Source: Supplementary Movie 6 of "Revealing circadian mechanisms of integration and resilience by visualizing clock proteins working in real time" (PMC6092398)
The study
The authors use high-speed atomic force microscopy (HS-AFM) to watch single purified clock proteins (KaiA, KaiC) from the cyanobacterium Synechococcus elongatus in solution. KaiC forms a six-subunit ring complex, hydrolyses ATP slowly and phosphorylates itself.

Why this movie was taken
It is part of the basic description of KaiC alone, before KaiA is added. Wild-type (unmutated) KaiC hexamers sit on silane-treated mica (AP-mica), which leaves the C-terminal side (CII, bearing the C-terminal tentacles) facing the probe. The buffer contains 2 mM Mg-ATP and no KaiA. There is no fluorescent marker: the image is surface topography, and brighter colour conventionally means greater height. Single view, opening with a text card ("KaiCII-WT with ATP"), then a close-up. Frame rate 2 fps (0.5 s per image); a clock in seconds is printed, reaching 10.5 s. The faint scale bar on the opening card appears to read 3 nm. The phosphorylation level of this sample is not stated.

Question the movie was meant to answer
What does the C-terminal face of a KaiC hexamer look like in ATP, and does its shape or subunit arrangement change over seconds?

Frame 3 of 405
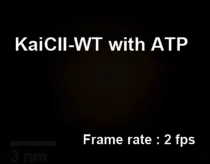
The system is a single KaiC hexamer, the core of the cyanobacterial circadian clock, lying with its CII face toward the probe. From other work, each subunit stacks two ATPase domains. CI couples slow ATP hydrolysis to KaiB recruitment (PMC5995851), while CII adds and removes phosphates at S431 and T432 near the subunit interfaces. ATP sits between neighbouring subunits and helps hold the ring together. Flexible C-terminal tentacles extend from CII, and KaiA captures them to promote phosphorylation. With no KaiA here, none should be captured, although the A-loop at each tentacle's base can still switch between buried and exposed states (PMC8538168).

The experiment asks whether this face keeps its six-part ring architecture or rearranges over seconds. KaiC is known to hydrolyse only about 15 ATP per subunit per day, roughly one per hexamer every 16 minutes, so a 10-second recording will probably contain no turnover at all. Any quick change would more likely reflect thermal flexing, mobile tentacles or the probe's push than catalysis or phosphorylation.

The molecule's state cannot yet be read: the opening card confirms wild-type KaiC with ATP at 2 fps, and behind it only a very faint rounded form is fading in. Subunits, pore and tentacles are unresolved, so neither symmetry nor phosphorylation state can be judged.

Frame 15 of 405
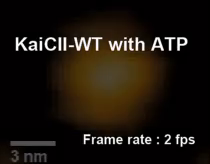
The KaiC hexamer shows no conformational change here. The whole view, scale bar included, is fading in together, so the growing brightness doesn't mean the protein is rising or binding more ATP. What emerges is a compact particle, about 8 nm across by the now legible 3 nm bar, slightly smaller than the roughly 10 nm known for a KaiC hexamer (PMC3161067) and plausible for its upper CII end.

The CII face peaks near its middle and slopes to the rim, with no dip at the pore. In other work the CII ring surface is itself described as dome-shaped, and X-ray scattering shows a bulge along the channel on one side, assigned to the C-terminal tentacles (PMC3161067). Tentacles are therefore probably crowding over the opening, where the probe averages their fast motion into one mound on an already domed ring. A blunt probe failing to enter a narrow pore could give the same dome. The slightly uneven outline could reflect tilt or mobile tentacles, and no individual subunits are resolved, so six-fold symmetry remains untested.

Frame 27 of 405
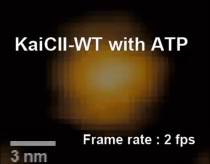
The KaiC hexamer keeps the same shape, and the image is still fading in along with its scale bar. The dome brightens in place, as one held scan would, so this interval shows neither a height change nor that the protein is stable over time.

The clearer view strengthens the domed reading of CII. The highest region is a slightly elongated crest about 3 nm across, near the molecule's middle, with no pore or six-part pattern. Six tentacles, each roughly 20 residues long (PMC6549140), rooted around the channel could probably make such a cap by moving faster than the half-second scan. The study's companion recording of the opposite CI face, at the same printed scale, frame rate and similar sampling, shows a six-lobed ring with an open pore. A blunt probe is therefore less likely to be the whole explanation, though the two faces were recorded separately and the CII opening may simply be narrower or covered by folded protein. The uneven lower flank could be tilt or off-centre tentacles. Faint relief at the edges of the view is probably neighbouring hexamers, too cropped to identify.

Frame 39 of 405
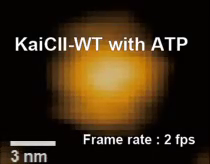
The KaiC hexamer still shows no rearrangement: the central crest and the sloping flanks stay in place while the whole view, scale bar included, brightens. Because this is probably one held scan, the unchanged shape is not yet evidence of stability in ATP.

With the rim now clearer, KaiC looks compact and nearly round, about 8 nm across both ways, with no open gap or split. That fits an intact ring held together by ATP at its subunit interfaces, although a dome without visible subunits cannot prove there are six. The stepped relief suggests sampling of roughly 0.4 nm, much finer than the approximately 3 nm expected between neighbouring CII subunits. Coarse sampling therefore probably isn't what hides them; moving tentacles or a broad probe remain better explanations. One flank is still lower, which could mean tilt or uneven tentacle cover. Only successive scans can show whether that asymmetry shifts, as mobile tentacles might, or persists, as tilt would.

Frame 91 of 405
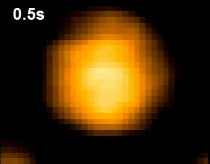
The CII face of KaiC changes its relief between the first two scans, while the hexamer stays one compact particle about 8 nm across. The clock confirms that everything before 0 s was a single held scan, so this is the first real test of movement. By 0.5 s the crest has turned from elongated across the molecule to elongated along the other axis. The centre of the high region has moved roughly 0.5 nm, little more than one sampling step, toward the formerly low flank, which is now raised.

That weakens my fixed-tilt explanation. The shift probably reflects C-terminal tentacles falling into a different average arrangement over the channel, though the hexamer rocking on the mica could do the same. An abrupt step along one shoulder suggests something moved, or the probe slipped, between scan lines, and a neighbour's edge also looks different, so some drift is possible. At KaiC's known slow turnover, ATP hydrolysis within this half second is very unlikely. Pore and subunits remain unresolved.

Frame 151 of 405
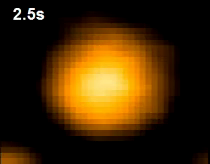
The CII face of KaiC fluctuates reversibly over these two seconds and ends as a single dome, so there is no directional rearrangement. At 1 s a tapering extension reaches about 2 nm past the rim, and it is gone by 1.5 s. The crest then has two summits about 2 nm apart, which merge again by 2 s. By 2.5 s it is broad and centred.

C-terminal tentacles are probably sampling different positions over the channel, with one briefly flung or dragged outward: a chain of about 20 residues could reach that far. The extension lies along the fast-scan direction, though, so it could equally be the probe losing contact on the downslope. With ATP turnover so slow, hydrolysis is an unlikely cause.

The neighbour's edge fades and returns in alternate scans, so part of the sub-nanometre crest shift I stressed earlier may come from scanning. The compact body persists, consistent with an intact ring, but subunits remain unresolved.

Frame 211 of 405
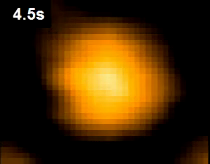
The CII face of KaiC keeps a stable core while its edge fluctuates. Over these five scans the single crest stays within about one sampling step (roughly 0.4 nm) of the same place, whereas the flanks change from scan to scan. A pointed bulge on one side appears at 3 s, shrinks at 3.5 s and returns at 4 s. One flank drops at 3.5 s, then recovers. A low skirt spreads from the shoulder at 4 s and is still there at 4.5 s, when a small ledge also juts from the rim nearby.

A rocking hexamer should carry its crest along, so mobile tentacles spilling over the rim now look more likely than whole-body tilt. Uneven probe tracking remains possible, particularly as neighbouring edges also change. The skirt has been seen in only two scans and faces faint relief from a neighbour, so contact or drift could contribute.

The two summits seen earlier have not returned, so they were probably a transient arrangement or noise. The compact body persists and no piece visibly leaves it, but with subunits unresolved this cannot show that all six stay in place.

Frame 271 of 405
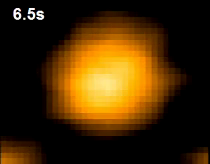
The CII face of KaiC keeps fluctuating around the same intact-looking body, without settling into a new shape. At 5 s it looks rounder and narrower, with a broad, high crest reaching toward one shoulder. By 5.5 s its flanks have spread again and the crest has moved back by about two sampling steps, so my earlier one-step limit on its wandering was too tight. The crest narrows at 6 s, then regains an arm toward the same shoulder at 6.5 s.

The tentacles could be bunching over the channel and then spreading over the rim, but the neighbours' edges also shrink at 5 s and widen at 5.5 s. Some of this apparent breathing probably comes from probe tracking. Every scan's crest also reaches nearly the same top brightness, as if height were scaled or clipped to each scan's peak, so a lower crest alone could make rim and neighbours look broader together. The 6 s shoulder sharpens into a point by 6.5 s on a flank that already bulged at 3 and 4 s. This recurrence suggests a favoured tentacle position or, because it lies along the scan line, the probe repeatedly losing contact. Pore and subunits remain hidden.

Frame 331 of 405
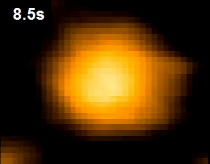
The CII face of KaiC keeps alternating between a compact and a ragged outline around a persistent core. At 7 s the hexamer is almost circular, with the side point gone. By 7.5 s it has projections on opposite flanks, a notch between two of them, and a crest stretched into two barely separated high patches, faintly recalling the earlier double summit. Low relief also bridges the gap between the hexamer and its neighbours in this scan, and the bridge is gone by 8 s. A single crest is back by 8 s and broadens by 8.5 s, its centre staying within one or two sampling steps.

C-terminal tentacles probably bunch over the channel and then splay past the rim, and the bridge could be tentacles of adjoining molecules or loose protein crossing the gap. However, the neighbours also shrink at 7 s and spread at 7.5 s, so part of this whole-field breathing, perhaps including the bridge, must come from probe tracking or scan-by-scan height scaling. My favoured-position idea weakens: the ledge recurs on the same side but shifts by 2 to 3 nm between 8 and 8.5 s, which suits different tentacles or repeated loss of contact along the scan line. Projections on both flanks at 7.5 s are harder to blame on one-sided contact loss alone. No piece visibly leaves the body, and no subunit is resolved.

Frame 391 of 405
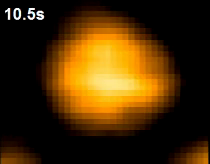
The CII face of KaiC now rearranges at its crest as well as its rim, so my earlier picture of a steady core with a restless edge was too simple. The crest is round at 9 s, lengthens across the scan direction at 9.5 s, and reaches toward one shoulder at 10 s. By 10.5 s it is a narrow ridge about 2.5 nm long with a lower arm, while the flank beside it has dropped. The side ledge is gone by 9 s, and only a faint wisp appears at 9.5 s.

C-terminal tentacles probably regroup over the channel. The final ridge spans only two or three scan lines, however, and runs along them, so a mid-scan tentacle movement or probe jump fits as well as a lasting shape. Neighbouring edges still fluctuate too.

Over 10.5 s, the compact body persists with no piece visibly leaving and no directional change, consistent with thermal motion rather than slow catalysis. Subunit number, six-fold symmetry, the pore and phosphorylation remain unreadable.

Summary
KaiC is the timekeeping enzyme of the cyanobacterial clock. From other work, ATP between subunits holds its hexamer together, and flexible C-terminal tentacles extend from CII until KaiA captures them to promote phosphorylation. Without KaiA, this hexamer kept a compact body about 8 nm across while its CII surface fluctuated without settling into a new form.

The opening fade-in is a held scan, so evidence about motion starts at 0 s. The crest changed orientation by 0.5 s, a tapering extension appeared at 1 s, and two summits at 1.5 s merged by 2 s. By 2.5 s the face was a broad dome. A side point stood out at 6.5 s, disappeared at 7 s, and gave way at 7.5 s to projections on opposite flanks and a one-scan bridge of low relief to the neighbours. At 10.5 s the crest was a narrow ridge.

Mobile tentacles could explain the wandering crest and the brief projections, but the overall breathing is not specific to them. Neighbours' edges fluctuated too, each scan seems scaled to its own peak, and the study's companion recording of the tentacle-free CI face varies about as much in apparent size (8% between scans, against 9% here). Slow ATP turnover makes catalysis an unlikely driver.

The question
The movie answers partly. In ATP, the CII face of KaiC looks like a rounded dome that is highest near its middle, clearest at 2.5 s. Its surface shape changes between half-second scans, as the crests and rims at 2.5, 6.5 and 10.5 s show, but the body remains compact and no piece visibly leaves it.

Subunit arrangement is not answered. No scan resolves six subunits or the pore, so a persistent outline is consistent with an intact hexamer but cannot exclude internal rearrangement. The companion CI recording, with similar sampling, does resolve six lobes around a pore, so the two faces look different under this method. One molecule over 10.5 s, without a no-ATP comparison or a known phosphorylation level, cannot show that ATP or phosphorylation causes this form.

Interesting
First, the CII face peaks where the CI face has a pore. Crowded tentacles probably cap the channel: X-ray scattering places a bulge there and assigns it to the C-terminal tails (PMC3161067). The folded CII ring is also described as dome-shaped, so it may contribute. The open CI pore makes a blunt probe less likely, though the recordings are separate. I am moderately confident in the cap. The study's tail-truncated KaiC also looks mostly domed from CII in a coarser recording, but that sample shows no clear pores from CI either, so it cannot decide. Close-ups of truncated and wild-type CII with one sharp probe would.

Second, projections come and go at the rim, at 1, 6.5 and 7.5 s. They could be tentacles reaching outward, which might help them meet KaiA. My confidence is low, because many lie along the scan line. Rotating the scan direction, lowering the probe force and comparing phosphomimetic with non-phosphorylatable KaiC would help.

Third, the body's centre wanders only about 0.2 nm while its crest shifts by up to about 1 nm, with neighbouring particles' edges nearby. The CI end is probably held by the mica, perhaps helped by crowding. I am fairly confident that it stays put, but not why. Sparse samples, and correlating fluctuations across whole neighbouring hexamers, would separate anchoring, crowding and shared scanning noise.

